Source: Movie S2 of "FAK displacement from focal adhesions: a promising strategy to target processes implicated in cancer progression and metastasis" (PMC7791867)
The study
The authors built a polypeptide from the LD2, LD3 and LD4 motifs of paxillin, designed to compete with paxillin for binding to focal adhesion kinase (FAK), and test what expressing it does to focal adhesions and to tumour cell behaviour.

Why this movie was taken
It belongs to the gel invasion tests. Human MDA MB-231 breast cancer cells, transiently transfected with GFP-fused LD2-LD3-LD4, were set in a flattened disc of 30% Matrigel with 1% serum, surrounded by 30% Matrigel with 5% serum, with 10% serum medium outside. Expressing and control cells are mixed in the same gel. Green marks cells expressing the GFP-fused polypeptide; cells without green serve as internal controls. The grey image appears to be transmitted light. Single panel. The curved edge in the first frame is probably the boundary between the two gels, but it is not labelled. Such recordings lasted 48-72 h; this movie's exact duration, frame interval and scale are not given.

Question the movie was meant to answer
Does expression of the polypeptide affect whether and how far cells invade the surrounding gel, compared with non-expressing cells?

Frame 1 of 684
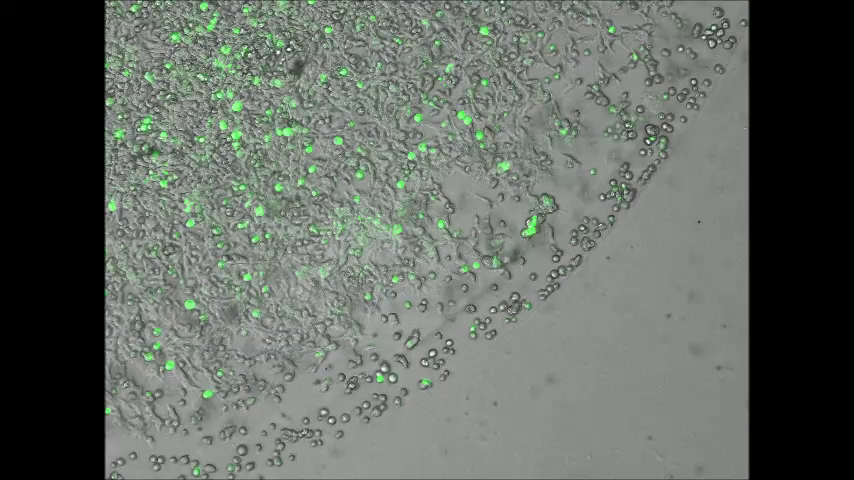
MDA-MB-231 cells, a mesenchymal and highly invasive breast cancer line, sit in a Matrigel disc facing a cell-free gel richer in serum, a gradient that should draw them outward. To invade, such cells extend protrusions, grip the matrix through integrins, pull with actomyosin, and release old adhesions. Paxillin's LD2 and LD4 motifs are known to bind the FAT domain of FAK, helping place FAK at adhesions, where its signalling drives adhesion turnover. The LD2-LD3-LD4 polypeptide should occupy FAK in paxillin's place, so the experiment asks whether expressing cells lose invasiveness beside non-expressing neighbours in the same gel.

Invasion has not visibly begun: the outer gel is empty beyond the curved edge, probably the gel boundary. Inside, many non-expressing cells are already elongated, so they have probably engaged the matrix, while cells along the rim are mostly round whether or not they carry GFP, so rounding there cannot be blamed on the polypeptide. In the crowded interior, the brightest GFP cells are mostly round among spindle-shaped neighbours. That fits weakened adhesion, but transfection stress, death or mitosis could also round cells. Expressing cells are a minority, so later counts must be judged against that starting proportion.

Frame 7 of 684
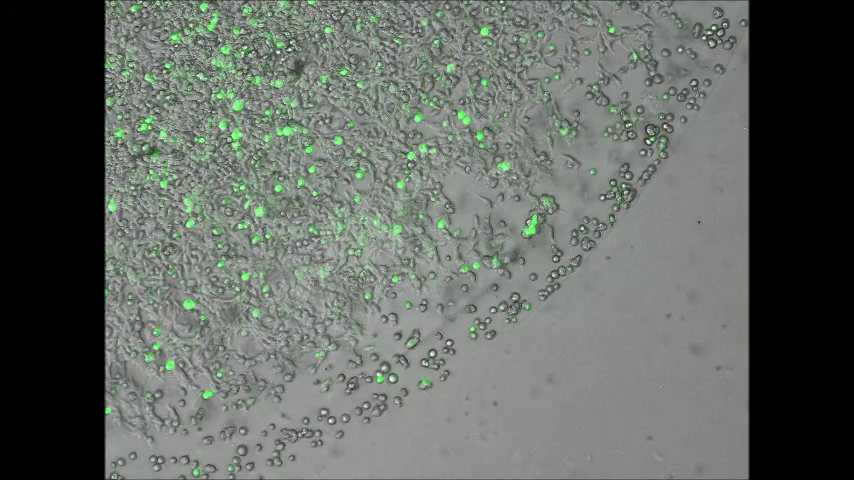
The non-expressing cells in the crowded interior are already remodelling: their spindle outlines have changed and shifted slightly among their neighbours, which fits protrusions extending and retracting as adhesions form and release. Some look rounder than before, perhaps from detachment or entry into mitosis, though small focus changes could alter their outlines too. None of this is yet directed outward.

The brightest GFP cells have stayed almost exactly in place and remain mostly round. That is what poor traction would look like if the polypeptide keeps FAK from working at adhesions, but stressed or dying transfected cells would also sit still. Cells at the rim barely moved, with or without GFP, and none has entered the outer gel. If the movie spans the usual 48-72 h evenly, roughly half an hour has passed, probably too short for much invasion, so the expressing cells' stillness is only a first hint.

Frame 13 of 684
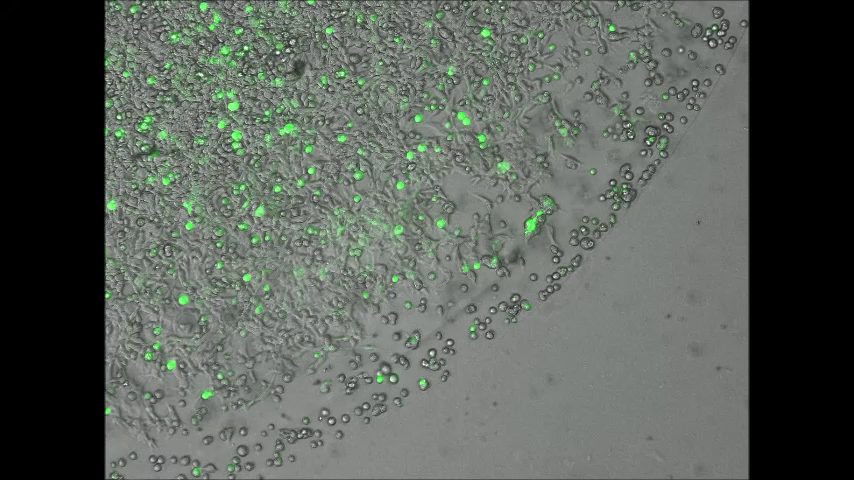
The non-expressing cells of the crowded interior keep reshaping and jostling, their spindles re-forming in new positions while the gel beyond the rim stays empty. This looks like exploratory motility within the disc, with no clear outward bias yet. The change arrives in one step because each exposure is held for six movie frames; if the usual 48-72 h is spread evenly over the movie, one step is again roughly half an hour.

The brightest GFP cells now begin to shift: several have moved by a fraction of a cell diameter in different directions, so this is not drift of the whole field. They remain mostly round, so busy neighbours may be pushing them through the soft gel rather than the cells crawling by their own traction. The GFP-positive cluster behind the rim has become more stretched, however, so some expressing cells may still change shape actively. Rim cells barely move with or without GFP, so the polypeptide's effect on invasion remains untested.

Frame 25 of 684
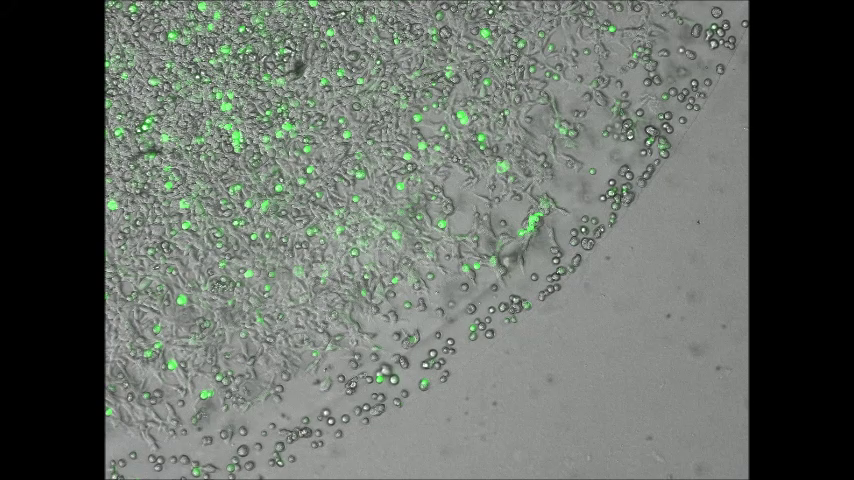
Non-expressing cells in the looser zone behind the rim are now gripping and probing the gel more clearly. Around the stretched GFP-positive cluster they form longer, branched spindles, some pointing toward the rim, as expected if protrusions are anchoring through integrins and actomyosin is pulling against them. This is the first hint of outward orientation, but no cell has entered the outer gel, and rim cells remain round and nearly still with or without GFP.

The brightest expressing cells still shift only short distances without a shared direction, and most stay round; a few in the interior have closed up into a short column. Weak traction plus pushing by neighbours would explain this, though stressed cells could be carried in the same way. The stretched GFP cluster has become narrower and more beaded. Its cells may be contracting, fragmenting or being pulled by the spindle cells attached around it, so its shape is weaker evidence for active crawling than I suggested.

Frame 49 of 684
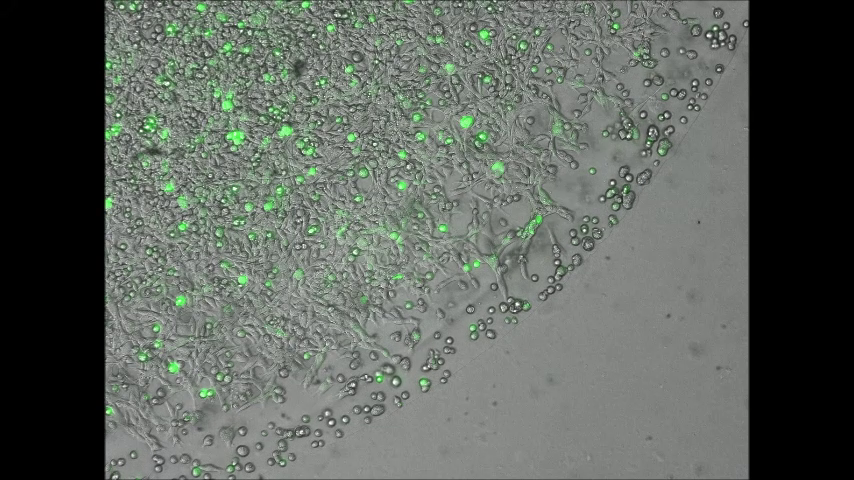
Spindle cells in the loose zone are now reaching the inner side of the rim. Several have lengthened outward around the stretched GFP cluster, and one long process ends beside the round rim cells. Protrusions are probably anchoring in the gel ahead and pulling the cell bodies after them, though the outer gel is still empty.

Some of these elongated cells carry faint GFP, including spindles near the cluster and one farther along the rim. The earlier split into elongated non-expressing and round expressing cells was therefore too simple. Low polypeptide levels may leave enough paxillin–FAK binding for spreading, although faint signal could also come from cells above or below.

The brightest cells stay round and show no outward advance. The interior column has compacted into a clump, and several neighbouring expressing cells now look like clusters of small beads. Blebbing or fragmentation could produce this, from lost adhesion signalling or transfection toxicity, but focus drifts gradually over the same interval and could give round cells the same look, so it is not yet evidence of death.

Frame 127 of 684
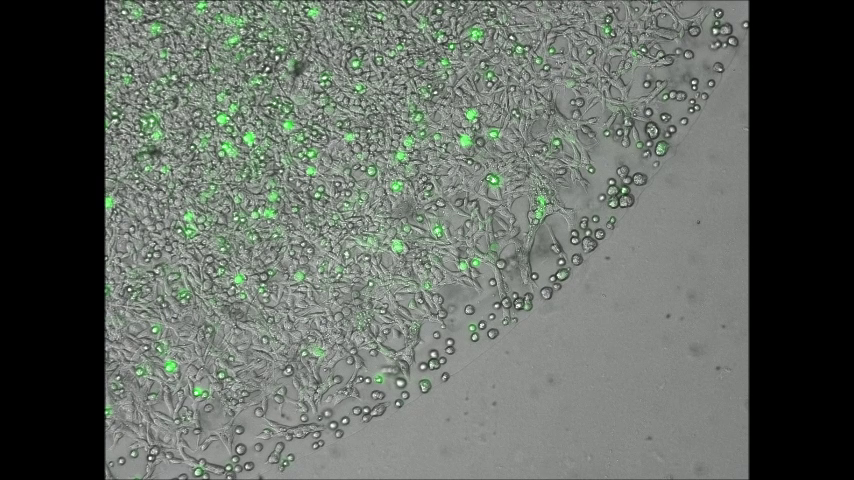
Non-expressing cells are spreading through the loose zone and now mingle with the round rim cells, with a branched network reaching the upper rim. This was gradual, as expected if cells repeatedly extend, anchor and pull, perhaps following the serum gradient or simply leaving the crowd. Some long spindles along the lower rim did not travel there: irregular clumps already at the rim spread in place. Elsewhere neighbouring rim cells, some carrying GFP, draw together into larger, smooth clumps while staying round, as if they hold one another better than the matrix. Nothing has crossed into the outer gel.

The brightest expressing cells join no directed advance. The stretched GFP cluster has shortened into beads and drawn back slightly from the rim, while processes remain strung around it, so it has probably lost its grip or is fragmenting.

The interior clump has separated into several bright bodies drifting apart. Its cells were therefore only loosely associated, and their short moves could be passive or weakly active. GFP dims in some rim cells, but interior expressers dim at the same time, so focus drift may contribute as well as fading, bleaching or death.

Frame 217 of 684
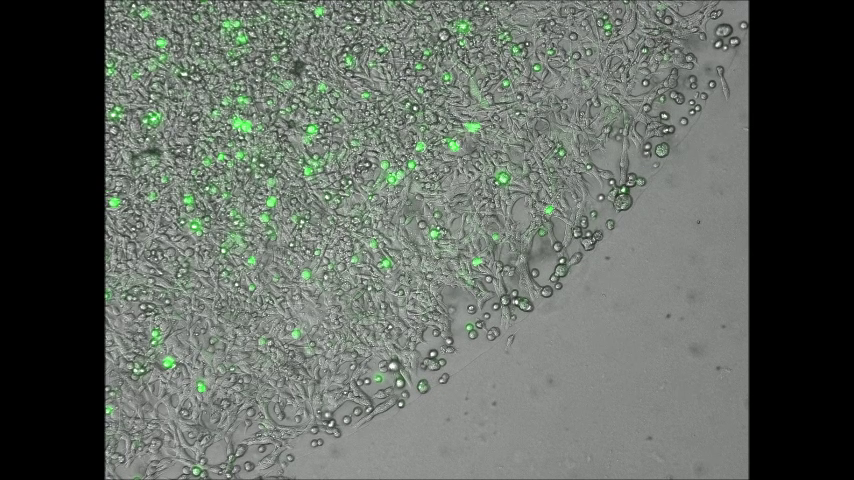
Invasion has begun: two spindle-shaped cells without visible GFP now lie at or just beyond the gel boundary, one below the middle of the rim and one near its upper end, where it grows out from beside a round rim cell. Both appear late in the interval, after other non-expressing spindles had lengthened through the loose zone and lined up along the lower rim. Leading cells probably anchored protrusions in the serum-rich gel and pulled themselves across individually, turning over adhesions as they went. Most round rim cells beside them, with or without GFP, stay put or gather into clumps.

No bright expressing cell crosses. Interior ones remain round and wander short distances without a shared direction. The beaded GFP cluster has resolved into two compact bodies that shift about a cell diameter back toward the rim among the spindles around them, so they may be carried or weakly crawling. Faint, elongated GFP signal persists in the interior, consistent with spreading at low polypeptide levels. The pattern fits impaired FAK-dependent traction, but two crossings prove little when expressers are a minority and some may be dying.

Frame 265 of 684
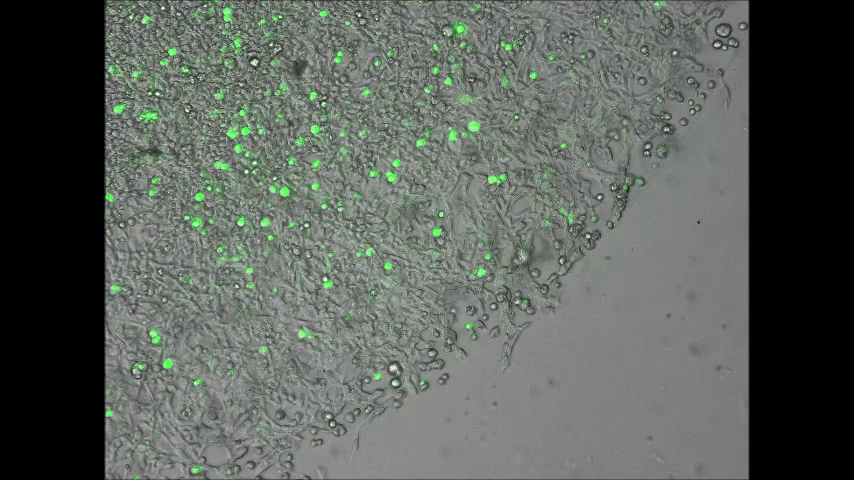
Invasion is now continuing at several points, led by cells without visible GFP. Below the middle of the rim, the pioneer spindle has become the tip of a longer, branched strand reaching back to the disc, so followers have probably joined it. Farther along the lower rim, a new thin process pushed out around mid-interval and has stayed extended. The leader may have left a loosened or aligned path through the gel, but matrix remodelling is not visible here. The upper pioneer's tip creeps outward about a cell diameter. Rounded clumps at the rim, including one with faint GFP, begin to open into angular, elongated cells, so rounding there is reversible.

No bright expressing cell crosses, and most interior ones shift only short distances. The brighter body left from the GFP cluster is an exception: it becomes oval, moves about two cell diameters toward the rim by mid-interval and stops against the round rim cells. Active crawling or carriage by surrounding spindles would both explain that.

Late in the interval a sudden focus change makes many beaded GFP cells look compact and smooth, so their beading cannot be read as fragmentation. Rounding persists, but toxicity is less certain.

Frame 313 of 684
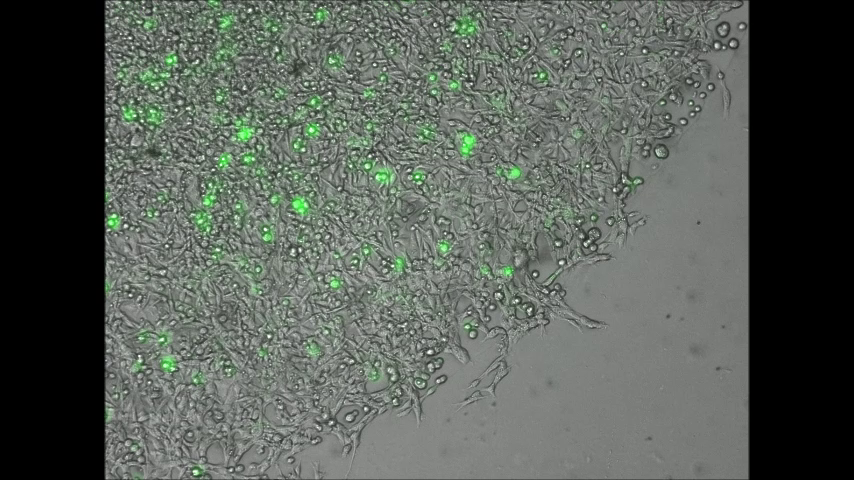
Invasion has moved from isolated pioneers to several multicellular strands, still led by cells without visible GFP. Spindles below the middle of the rim fanned outward early in the interval and lengthened steadily into a thick, pointed strand. Nearby, two more strands emerged where rounded rim clumps had been opening into spindles, so cells that waited at the rim also supply invaders. The first pioneers now lie ahead as a small group with a gap behind them, so they have probably released their rear adhesions and moved on. Several cells leaving from one stretch suggests that leaders ease the way for followers. The upper pioneer has hardly advanced, so crossing does not ensure continued migration.

Bright expressers shift or pair up inside the disc, and none crosses. Weak expressers do better: a faintly GFP-positive spindle pushes its tip just past the lower boundary, another lies along that boundary, and a third elongated one lies at the base of a new strand. At low signal, expression prevents neither spreading nor reaching the edge. The beaded look returns in the last exposure with another focus change, so it says little about fragmentation; toxicity remains untested.

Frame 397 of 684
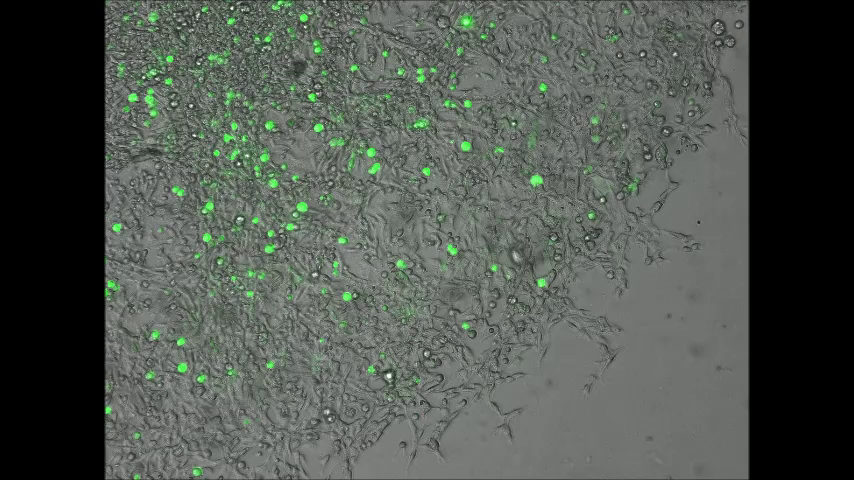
Invasion has become a broad front of branching strands, led by cells without visible GFP. The thick strand below the middle of the rim has split into thin chains as its leaders turn and advance, and new strands fan from the upper rim, lengthening steadily through the second half of the interval. The upper pioneer, stalled earlier, now trails a longer chain outward. Inside the disc, gaps open between the spindles, probably because cells pull on one another and on the gel, or leave.

No bright expresser crosses. Two round ones behind the rim shift outward slowly without elongating, so the moving crowd may carry them. Faint GFP behaves differently: a weakly positive, elongated signal beside the strand base moves out among the strand's cells, crosses the boundary around mid-interval and ends more than a cell diameter beyond it. A weak expresser has therefore probably invaded among GFP-free cells, by its own traction or by using their path, which would fit a dose-dependent block.

Beaded expressers return to smooth and round after refocusing, so the beading was mostly a focus effect. Persistent rounding of bright cells fits poor adhesion, though stress remains possible.

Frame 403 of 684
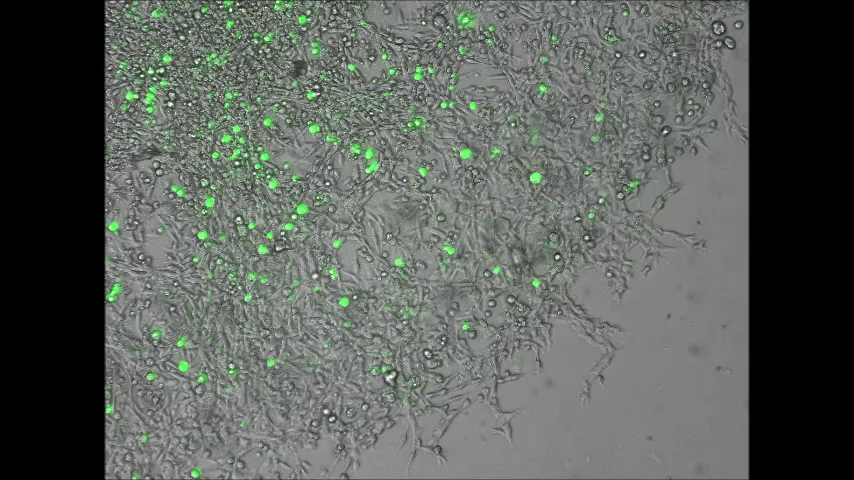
The strands led by cells without visible GFP keep creeping outward. The most advanced branch on the upper side of the front has lengthened by a fraction of a cell length, and the chain below the middle of the rim has also edged forward. Both stay joined to the cells behind, so leaders are probably extending and re-anchoring while followers hold the chain together. All of this arrives in one step, together with a refocus. The apparent sharpening of spindles across the disc is therefore mostly optical, not a burst of spreading.

The refocus also makes the weakly GFP-positive cell in the outer gel clear: a short, elongated cell about three cell diameters beyond the boundary, within the strands but behind their tips. No bright expresser crosses. Most remain round and shift less than a cell diameter in mixed directions; one behind the rim wobbles slightly inward, too small a change in one step to show that its outward drift has ended. A bright GFP-positive cell just behind the advancing upper branch stays put. Position near an open path is evidently not enough for it to follow, though poor health could hold it back as well as weak FAK-dependent traction.

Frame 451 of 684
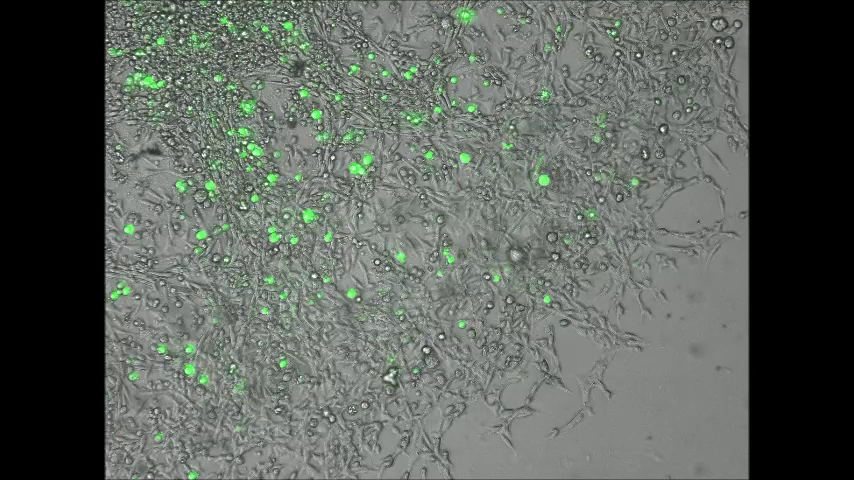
Cells without visible GFP are turning the invasive front into an open network. On its upper side, neighbouring chains bend toward each other and meet around a patch of empty gel, so leaders probably steer along tension or aligned matrix as well as outward. Below, the advanced chain separates early from its parent strand and then moves on as a small group, while the strand behind lengthens separately. The links I thought held the chain together were therefore temporary, as expected if rear contacts release under traction. The weakly GFP-positive cell in the outer gel stays elongated for much of the interval and ends three to four cell diameters beyond the boundary, so it keeps pace with followers but does not lead.

Inside the disc, a clearing widens steadily as spindles gather into dense, parallel bundles around it. Collective contraction of cells and gel is likely, though local emptying or lifting could contribute. Bright expressers collect along one bundle and clump deeper inside while staying round, which suggests transport by neighbours. One behind the rim moves outward by about two cell diameters without elongating and reaches the boundary, but none is clearly across. Impaired FAK-dependent traction still fits bright cells, but poor health is not excluded.

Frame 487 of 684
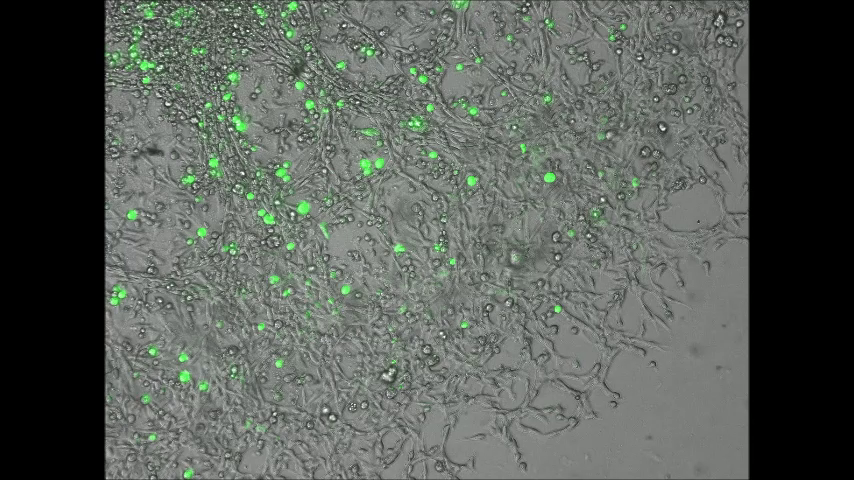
Cells without visible GFP are consolidating the front into a network. The small group I described as having moved on is joined again, through curved chains, to the strand behind it, so detachment was reversible. Farther up, more spindles fan outward, while the chains around the empty gel patch stay linked, probably under shared tension. Several leading tips now end in round cells, perhaps pausing, detaching or entering mitosis.

Inside, spindles keep tightening into bundles beside a widening clearing. Most bright expressers there remain round, but one beside the bundle changes from round to spindle-shaped and stays so, and another farther toward the rim draws out into a thin spindle. Rounding is therefore not permanent in every visibly expressing cell, and death cannot explain these two; a lower polypeptide dose or respreading after division might.

A small round bright expresser that had reached the boundary now lies almost a cell diameter beyond it, far behind the leaders. It never elongates, so neighbours may have carried it or it may move weakly while rounded. Faint GFP also marks thin spindles several cell diameters into the outer gel, so weak expressers take part in the network without leading.

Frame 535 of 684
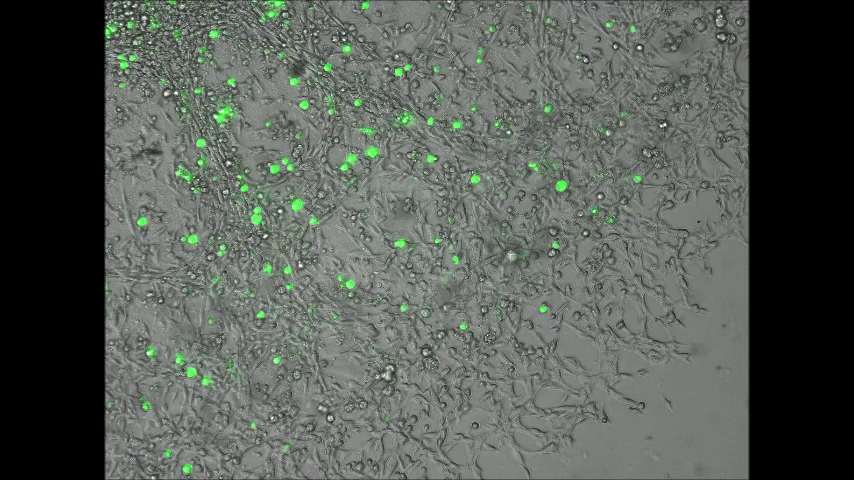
Cells without visible GFP keep extending the front, which is now becoming denser and less looped. Spindles on its upper side fan further outward, while below, followers fill much of the gel once enclosed by chains. Shorter spindles replace several long links, and the upper gel patch appears to have opened outward, so contacts are probably being broken and remade as cells pull. One cell without GFP now lies alone ahead of the front and ends spindle-shaped, showing that chain contact is not required.

Inside, the bundle beside the clearing narrows gradually, consistent with continuing collective contraction. One of the two spindle-shaped bright expressers rounds early and stays round, so its spreading was not stable; the other remains elongated. Unstable adhesion is plausible, but stress or division could also cause rounding.

A large round expresser behind the rim moves outward about a cell diameter, while the small round one that had crossed the boundary slips back to it, a reversal that fits passive jostling better than invasion. Thin, faintly GFP-positive spindles stay visible in the outer gel during part of the interval, so the weakest expressers are less restrained than the bright ones.

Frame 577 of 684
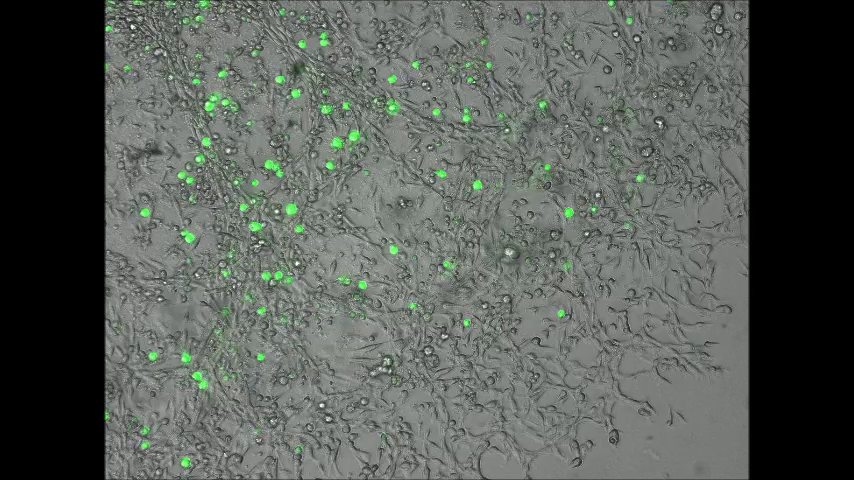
Cells without visible GFP keep the front moving as a connected advance. Along the upper and middle front, branching spindles extend steadily by roughly a cell length and fill more of the remaining gel. Below, chains again bow into loops around empty patches, and several tips end in rounded cells, so leaders probably alternate between pulling, releasing and pausing. The lone cell ahead stays detached and becomes branched or joins a second cell, as if probing the gel for anchorage.

Bright expressers move in two directions. Deeper inside, several round ones beside the bundles drift inward together, consistent with transport by contracting neighbours. Near the rim, several round ones move outward by one to two cell diameters without elongating. One of these lies more than a cell diameter beyond the original boundary by the end, and two smaller, dimmer ones lie just past it. So expression does not absolutely bar crossing, though all remain far behind the leaders. Their shared drift is more than simple jostling; a flow of neighbours or weak rounded migration is possible. The expresser previously still elongated is no longer recognisable as a spindle. Slow, rounded movement still fits poor traction, though transfection stress remains possible.

